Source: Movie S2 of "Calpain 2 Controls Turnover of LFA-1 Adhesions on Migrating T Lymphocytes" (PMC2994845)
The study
The authors ask whether the calcium-dependent protease calpain takes part in the turnover of LFA-1 adhesions when human T cells migrate on ICAM-1, the ligand of LFA-1. They use inhibitors, siRNA and live imaging.

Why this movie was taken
It is the inhibitor-treated counterpart of Movie S1 (untreated cells). Human T lymphoblasts, expanded from blood, were labelled with Alexa488-conjugated Fab' fragments of the anti-LFA-1 antibody YTH81.5, which does not block LFA-1 function. Green therefore reports LFA-1. Cells were placed on ICAM-1-coated glass and allowed to migrate for 20 min with the calpain inhibitor calpeptin (50 µg/ml), then filmed on a laser scanning confocal microscope. Single panel, green channel only. The methods give 10 s between images; no clock or scale bar is visible in the frames supplied. The last frame supplied shows slanted streaks across the whole field and looks like a file or decoding fault, so it should not be read as biology.

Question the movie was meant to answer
How is LFA-1 distributed on a T cell migrating on ICAM-1 with calpain inhibited, and how do this distribution and the cell's shape change over time?

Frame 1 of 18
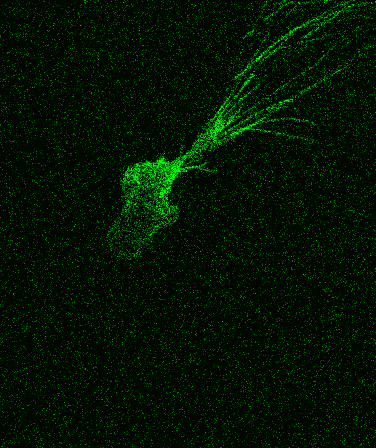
A human T lymphoblast crawls on ICAM-1 by using the integrin LFA-1 as its grip. Talin links ligand-bound LFA-1 to actin, so the cell can pull against the glass; new bonds must form toward the front while old ones let go at the rear, where myosin contraction pulls in the uropod. Calpain is a candidate for this release, since in other cells it cuts talin and other adhesion proteins. Calpeptin has been present for about 20 min, so the movie asks what happens to LFA-1 and cell shape when that protease is blocked. The Fab' reports where LFA-1 is, not whether it is active or bound.

The cell is already strongly polarised and appears stuck at its back. Its broad, faintly labelled end is probably the leading lamella, while LFA-1 is denser in the opposite part of the body and in a narrow stalk that splays into many long, thin LFA-1-bearing strands. These look like retraction fibres: membrane drawn out between a body that has moved on and rear attachments that have not released. Their length, greater than that of the body, suggests that the front could still advance despite poor rear detachment. One frame cannot prove direction, and without the untreated cell the effect cannot yet be assigned to calpain.

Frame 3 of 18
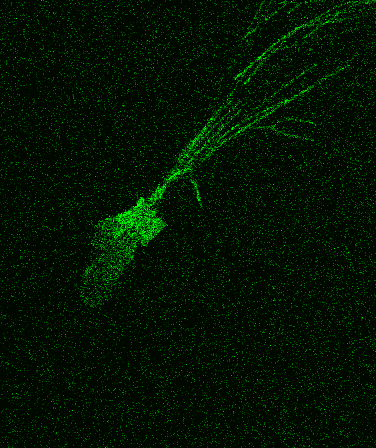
The T cell is crawling away from its own tail, which confirms that the broad, faintly labelled end leads. The front and body both advance by roughly half a body length, while the tips of the outer retraction fibres keep their positions on the glass. These fibres are therefore anchored, very probably by LFA-1 still bound to ICAM-1. The fork is anchored only at its ends: both prong tips hold, but the point where they join slides away from the cell by about a quarter of a body length, probably because two taut membrane tubes zip together between fixed ends. The body's own adhesions must be letting go well enough for it to move, so any failure of release is concentrated at the trailing membrane.

As the body pulls ahead, the LFA-1-rich stalk is drawn out, and its webbed base thins into separate strands that now begin where the body's rear used to be. Membrane and LFA-1 are probably being left behind as new fibre. Not every strand holds: the far tip of a straight inner strand draws in toward the cell, and a short one beside the stalk swings to a new angle, so it is loosely attached or free. LFA-1 stays densest in the rear half of the body, with less in the lengthening lamella.

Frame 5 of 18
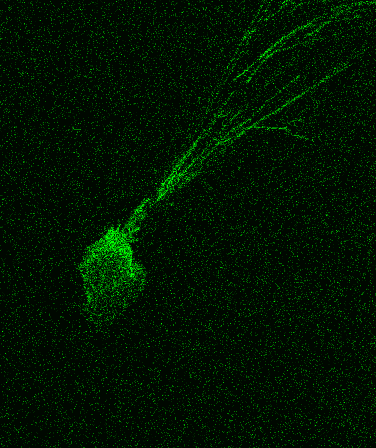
The T cell keeps pulling its body forward, but now the rear advances further than the front, so the cell becomes shorter and broader. The wide shoulder at the back has been drawn in, and membrane now bulges from one flank further forward. Rear contraction, probably driven by myosin, is therefore still working with calpeptin present, and LFA-1 under the body itself is releasing. LFA-1 stays densest where the body meets the stalk, at more than twice its level in the lamella; thicker or folded membrane there could add to this signal.

Behind the body, the point where the fibres converge moves forward as the stalk is drawn out, and the stalk narrows to a faint neck, perhaps a thinning tether; a break cannot be claimed. The main outer fibres hold their positions, still anchored. Release is not wholly blocked, however: the straight inner strand keeps shortening from its far tip, as if its attachment peels step by step; the loose short strand shrinks to a fragment and vanishes, by detaching or leaving the focal plane; and one prong of the fork fades while its join creeps slightly further out.

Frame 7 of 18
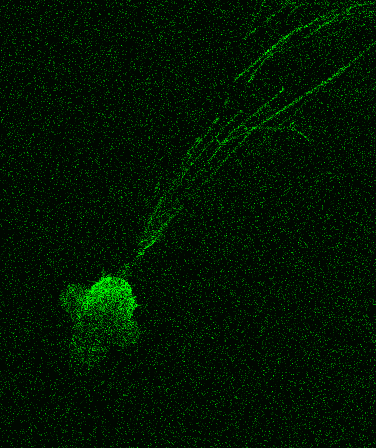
The T cell moves about another half body length, in two steps. The rear is pulled in first while the front barely advances and the body broadens; then faintly labelled lobes push forward as the rear rounds up. Contraction and protrusion both still work under calpeptin. The dense LFA-1 cap tightens around this rounded back edge, probably because rear contraction concentrates LFA-1-bearing membrane there, though greater thickness could contribute. A pale lobe also pushes out sideways beside the cap, so protrusion is not confined to the leading side.

The thick stalk is now drawn out into separate thin strands, and only a faint, possibly broken link reaches the body. This supports the idea that the cell leaves membrane and LFA-1 behind as fibre. The main fibres and the fork stay anchored, but the straight inner strand goes on shortening from its far tip, which fits steady peeling of weak attachments better than a single slip. Another outer fibre loses its middle stretch by breaking, lifting away or thinning below detection.

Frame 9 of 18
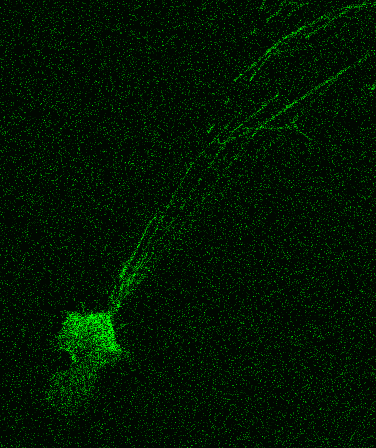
The T cell is now visibly held by its tail while its front pulls on. The sparsely labelled lamella reaches forward first and the rear follows, for a net advance of about half a body length; the lamella ends as a narrow lobe joined to the body by a waist. The side lobe beside the cap is no longer distinct, so protrusion is again mostly forward.

The rounded LFA-1 cap is first drawn into a cone toward the stalk, then the rear becomes flat and angular, with strands leaving from one corner. This shape suggests tension between the advancing body and its anchored fibres. The link I called possibly broken is evidently continuous. Although the rear changes shape, LFA-1 keeps its gradient: the rear third of the cell carries about three times the signal of the front third, so the integrin is not redistributing toward the new lamella.

The newest tail splays into strands just behind the cell, so fibre is probably still being added. The main outer fibres stay anchored, but several inner strands fade or collapse into the bundle, showing that weaker attachments still give way under calpeptin.

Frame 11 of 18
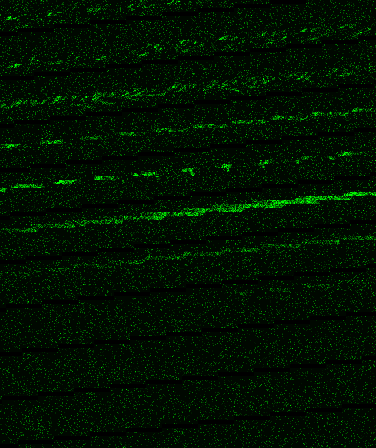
The T cell draws in its back and flank, leaving more membrane anchored to ICAM-1. In the last new view, at frame 10, the LFA-1-dense rear narrows and rounds up as it moves forward, while the sparsely labelled lamella advances and widens, erasing the waist. Rear contraction and front protrusion therefore still cooperate under calpeptin.

The angular corner on the flank is drawn out into short LFA-1-bearing strands as the body pulls away, suggesting that retraction fibres also form outside the main tail. The newest tail rearranges: one strand stands apart at a new angle, and another ends in a bright knob, perhaps a held adhesion or membrane gathered after recoil. Its link to the rear is faint again, but a break cannot be claimed. The main outer fibres remain in place, although the fork's connection to the bundle fades.

The current image is not a later moment of the cell. Its scrambled lines, put back in order, give the same picture as frame 3, so the file has started to repeat and the observed biology ends at frame 10.

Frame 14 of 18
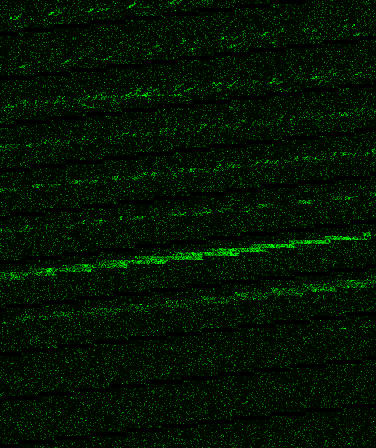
The T cell makes no new move here, because these images repeat frames 4 to 6 in scrambled form. The steady shift of the strongest streaks is the same crawl shown again, and neither it nor the fading of single streaks is later migration, LFA-1 loss or fibre release.

The repeated stretch is the cell's contraction phase. The rear gains nearly half a body length while the front gains only about a fifth, so the cell shortens by about a quarter and broadens by more than half. This is what rear contraction against a slow front should give, and it shows that the LFA-1 holding the body itself lets go with calpeptin present. The main outer fibres meanwhile stay anchored, so weak release is confined to the trailing membrane rather than shared by the whole cell. Contraction alone cannot say whether calpain is involved, since myosin could pull the rear free without it.

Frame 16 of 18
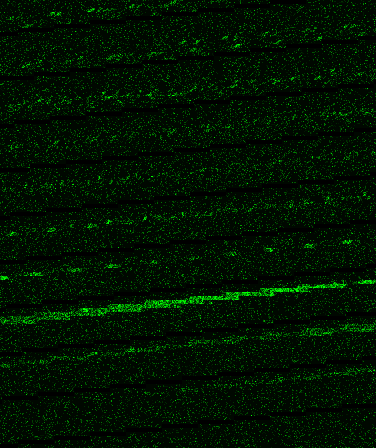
The T cell is again not seen at any later time: these images repeat frames 7 and 8, so the steady shift of the LFA-1 signal is no evidence that the cell kept migrating.

The repeated stretch is the protrusion phase that followed the contraction. Between frames 6 and 8 the front gains more than half a body length, about twice what the rear gains, and the cell lengthens by over a third. The new lamella carries only about a third of the LFA-1 signal of the rear, so protrusion runs ahead without drawing much of the rear's integrin with it. Seen together with the preceding shortening, this makes the crawl an alternation of rear retraction and front extension, with the anchored tail pulling the rear into a cone as the front moves off. Tail tension might set that rhythm, but the movie does not measure force.

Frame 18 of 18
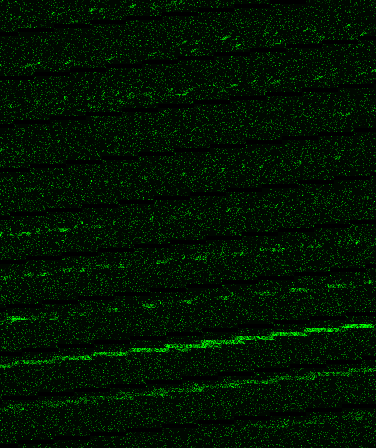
The T cell's record closes at frame 10, which the last images repeat together with frame 9. Nothing is therefore known about whether the tail broke, recoiled or stalled the cell afterwards. Over the real record the calpeptin-treated cell crawls about one body length every 50 s, if images are 10 s apart. Protrusion and rear contraction continue and weak attachments give way, while long LFA-1-bearing fibres stay attached out to more than two body lengths.

The companion film of one untreated cell separates what may be special here. That cell also carries more LFA-1 toward its rear and covers a similar number of its own lengths per image, but it trails only a few thin fibres, about one body length at most, and its longest is almost gone within one image. The treated cell thus fits impaired LFA-1 release at the trailing membrane rather than blocked motility. Calpain's role, perhaps through talin cleavage, which speeds adhesion turnover in other cells (PMC3319578), remains inferred: calpeptin also strongly inhibits cathepsins (PMC10584882), and mouse T cells lacking calpain 4 migrate normally on ICAM-1 (PMC2866319).

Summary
A T cell crawls on ICAM-1 by forming LFA-1 attachments toward the front, pulling through actin and releasing attachments at the rear. Only frames 1–10 are distinct moments: 0–90 s if the stated 10 s interval applies, which no clock confirms. Frames 11–18 are scrambled repeats of frames 3–10, so they show no later migration. At 0 s, the calpeptin-treated cell already trails long LFA-1-bearing retraction fibres from a thick stalk. By 40 s (frame 5), the rear has contracted, LFA-1 is dense where the body meets the stalk, and the stalk is drawn out. By 80 s (frame 9), the body has advanced about one and a half lengths, its rear is angular as if under tension, and a sparsely labelled lamella extends ahead. The distance from the body to the fixed fork tips has about doubled, so the cell probably adds membrane to its tail. The main outer fibres stay anchored, while an inner strand shortens steadily from its far tip and others fade or collapse. The fork's join slides outward over frames 1–4 while its tips hold. The rear is rounding up again at the last view, about 90 s.

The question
LFA-1 is sparse in the lamella, about three times denser in the rear third of the body, and present along the trailing fibres; this gradient barely changes (frames 2–10). The body alternately shortens and extends, while its tail lengthens and thins from a stalk into strands. The main fibres hold as the cell advances, so release appears impaired at the trailing membrane, although weaker strands give way and motility continues. The movie answers clearly for distribution and shape in this one cell over 90 s, but not for its later fate. The untreated cell of Movie S1 also carries more LFA-1 toward its rear (about twofold) and covers a similar number of body lengths per image, but trails few, short fibres, and its longest is almost gone within one image. The long, persistent, multiple fibres are thus the main difference, from one cell each. Attribution to calpain needs more specific inhibition: calpeptin also inhibits cathepsins (PMC10584882), mouse T cells lacking calpain 4 migrate normally on ICAM-1 (PMC2866319), and blocking Gαq/11 also leaves T cell rears attached (PMC3372505).

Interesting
1. A curved outer fibre keeps its shape and near end through frames 1–10. LFA-1 signal bridges the gap toward the tail at first, partly from neighbouring strands, but falls to near background from frame 6, without the fibre recoiling. It is probably attached along its length rather than held taut by the cell, and may become abandoned membrane. Confidence is moderate, since a link could be too faint to see. Interference reflection imaging with a membrane dye, or laser-cutting the fibre, would test this.

2. Front and rear advance unevenly: over frames 4–6 the rear gains twice as much as the front, and over frames 6–8 the front gains twice as much as the rear. Tail tension might load and release in cycles. Confidence is low, with one cell and few cycles. Traction microscopy with myosin imaging, or cutting the tail, could test it.

3. The growing tail carries LFA-1 away from the body, so prolonged migration might deplete surface LFA-1. The body's total signal shows no steady fall over frames 2–10, so depletion is not seen on this time scale. Confidence is moderate that LFA-1 is left behind, low for depletion; fading of fibres could also be bleaching. Longer, bleach-corrected measurement of body and tail signal, with photoconvertible LFA-1, would test it.

